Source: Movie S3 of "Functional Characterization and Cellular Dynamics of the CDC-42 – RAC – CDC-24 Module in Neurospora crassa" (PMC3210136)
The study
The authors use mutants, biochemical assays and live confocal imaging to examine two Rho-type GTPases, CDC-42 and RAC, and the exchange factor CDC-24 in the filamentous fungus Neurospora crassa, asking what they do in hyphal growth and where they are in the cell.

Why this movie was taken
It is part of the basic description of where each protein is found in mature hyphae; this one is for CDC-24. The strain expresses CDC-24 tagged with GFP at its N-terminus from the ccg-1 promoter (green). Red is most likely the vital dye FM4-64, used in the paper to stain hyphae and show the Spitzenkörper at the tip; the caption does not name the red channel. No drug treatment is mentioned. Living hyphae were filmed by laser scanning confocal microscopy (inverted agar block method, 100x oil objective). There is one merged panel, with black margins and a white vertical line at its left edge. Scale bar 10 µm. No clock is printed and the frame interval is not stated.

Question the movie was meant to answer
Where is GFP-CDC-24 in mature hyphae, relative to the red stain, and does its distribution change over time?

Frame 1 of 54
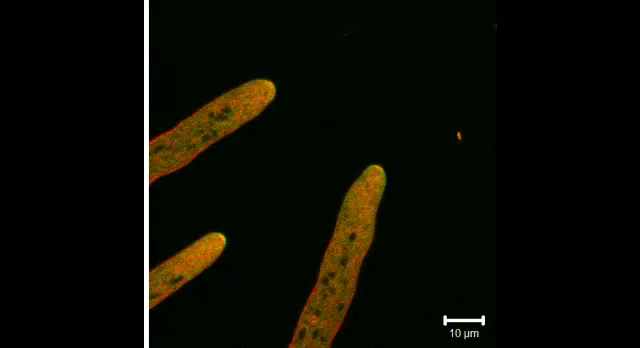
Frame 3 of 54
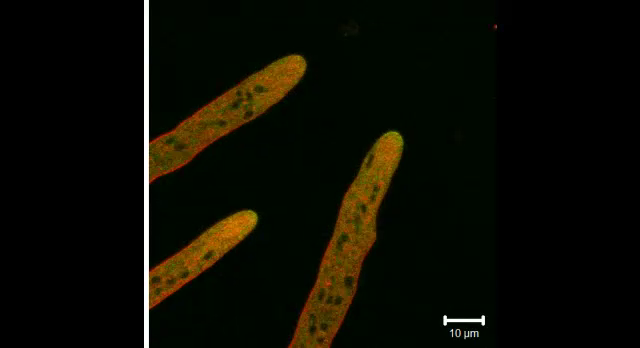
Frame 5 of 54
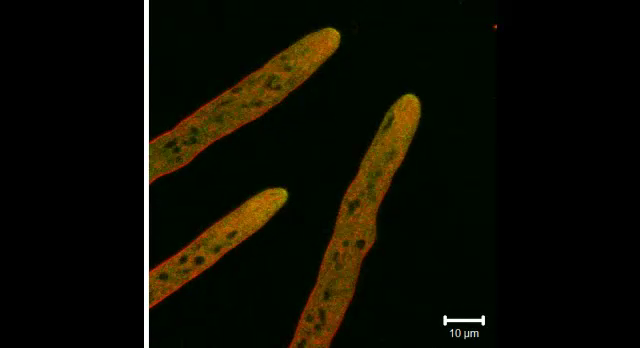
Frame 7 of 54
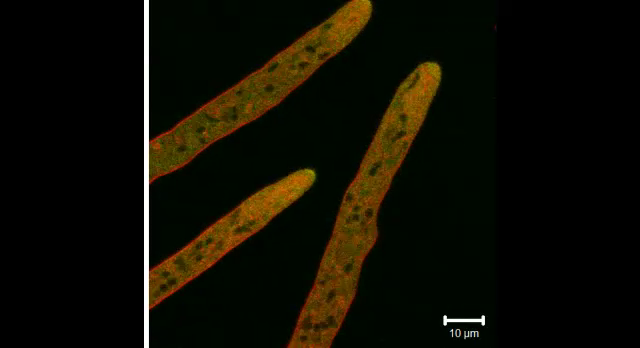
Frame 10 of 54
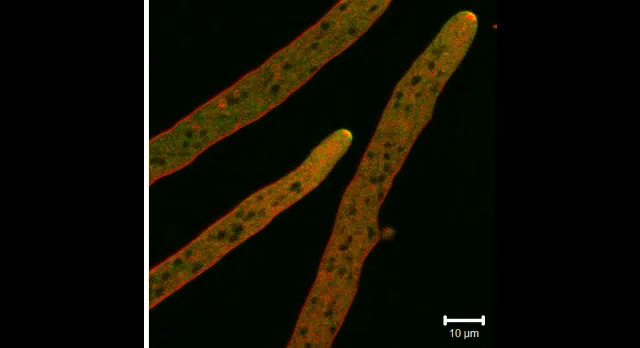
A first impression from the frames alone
Both septa appear in wall that was at the apex about 35 frames earlier, as if wall age sets where and when they form. By eye, the septum of the branch-bearing hypha lies where its apex was at about frames 2-3, and paired bars appear at about frame 37. The upper hypha's septum lies where its apex was at about frames 3-4, and its bars appear at about frames 39-40. The delays are nearly equal (about 35-36 frames), and the order of septation matches the order of tip passage, which would explain the 2-3 frame offset. A site marked at or soon after tip passage, or a timer tied to wall or cytoplasm age, would fit. Distance behind the tip fits equally well, because both tips grew at about 5 µm per step and then left the field. Only two septa are available.

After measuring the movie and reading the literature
Two septa form 15 minutes after tip passage
In two of three neighbouring Neurospora hyphae a cross-wall began to form about 15 minutes after the tip had passed that spot, while the third, slower hypha made no complete one in wall just as old, which fits the published rule of regular septum spacing and does not show that wall age sets the site.

The decisive test, whether delay or distance is constant across hyphae of different speeds with tip and previous septum in view, cannot be run on this movie. What can be said rests on two septa in three hyphae.

A Neurospora hypha extends only at its tip, so every piece of wall was once at the apex. A septum lying where a tip used to be is therefore expected; only the delay could be informative.

The first reader's measurements hold for 2 of 2 septa. The field is fixed to about 0.3 µm. The tips crossed the future septum sites at frames 2.1 and 3.5. Bars appear at frames 36-38 and 38-40.5, depending on the criterion, and both close at about frame 49. Delays are 34-37 frames. Random septum positions would agree this well about 11% of the time and match the order about half the time, so the coincidence is weak evidence.

The paper's Fig 9C supplies a clock. It is a crop of this same movie, matched by eye at frames 10, 39, 46 and 54, giving about 25.4 s per frame: a delay of about 15 min at about 12 µm/min. If growth continued unchanged off-screen, the septa began 171-194 µm behind the tip.

That is the scale of published septation in this fungus: spacing 93 µm, site 165 µm behind the tip, growth 13 µm/min, ingrowth to completion about 5:30 (PMC4011870). The match is not exact. The published distance is for actin-tangle assembly, and back-dating our septa gives about 120-140 µm. At steady speed constant distance and constant delay are the same thing, and these two hyphae differ in speed by only 6%.

The third hypha speaks against age as the sole trigger. Its tip passed 62 µm of visible wall between frames 2 and 18, so by frame 54 that wall was at least 36 frames old, yet it holds no complete septum (bar score 17, against 112 and 122). The detector would miss a septum in its first spots. This hypha had slowed to about 2.8 µm per frame, so by extrapolation most of its visible wall was still closer to its tip than 171 µm, as a distance rule would predict. This is one hypha, with an unknown previous septum.

Seen: two septa, their sites, times and delays. Untested: what the hypha senses, and whether a site is marked early, since no early septal protein is imaged. The other five movies are too short or show no septum in the frames sampled. The source paper shows one septum without its tip history (Fig 9C). The finding is real, ordinary, and follows approximately from a spacing rule already in print.

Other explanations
(1) Wall or cytoplasm age as the sole trigger (about 3%): near-equal delays in 2 of 2 septa; against, 1 of 3 hyphae has 62 µm of watched wall at least 36 frames old without a complete septum, and older wall proximal to both septa stays open. Age combined with a spacing or cell-cycle rule is not excluded (about 5%). (2) Site marked at or soon after tip passage (about 4%): untested, no early septal marker imaged; no consistent bar signal at either site from frame 29 until the bars (earlier frames not measured). Published tangles appear only 4.5-6 min before ingrowth and the proto-ring then moves about 4 µm, against an exact early mark. (3) Chance agreement in a small field: p about 0.11, cannot be dismissed with two septa. (4) Drift or display artefact: excluded (drift about 0.3 µm; bars grow inward progressively). (5) Laser or dye stress setting off both septa together: not excluded; green falls through the movie, but the lower hypha in the same field made no complete septum.

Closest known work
PMC4011870 (opened) is nearest: N. crassa septation regular in space and time, site 165±3 µm behind the tip (n=50), spacing 93±2 µm (n=36), critical length 250±5 µm (n=10), growth 13 µm/min; its Fig 1 legend (figure not viewed) marks tip positions and, predictably, the place where septation occurred about 6 min later. Same: organism, agar-block confocal imaging, regular site behind a steadily growing tip, ingrowth time. Differs: actin marker, many hyphae, measured distances, size-sensing interpretation. Left as new: only a tip-passage delay of about 15 min for two septa, which roughly follows from those numbers. PMC5133687 (opened): review, mentions the tangle only. PMC3804505, PMC3998894, PMC3653863: search openings only, not opened.

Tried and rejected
Mask-based tip finding failed for the lower hypha, and its axis trace was corrupted at frames 13-17 where it met the next hypha, so the lower speeds and the speed of frames 16-22 in a check were discarded; newly occupied pixels in a corridor replaced them. The half-width bar detector misses first-stage spots, so the lower-hypha negative covers half-grown or complete septa only. The upper peak at 46.5 rather than 49.5 µm reflects an oblique septum. Contrast onset is uncertain by about 2 frames, so two criteria are given. Fig 9C matching is by eye, not by correlation.

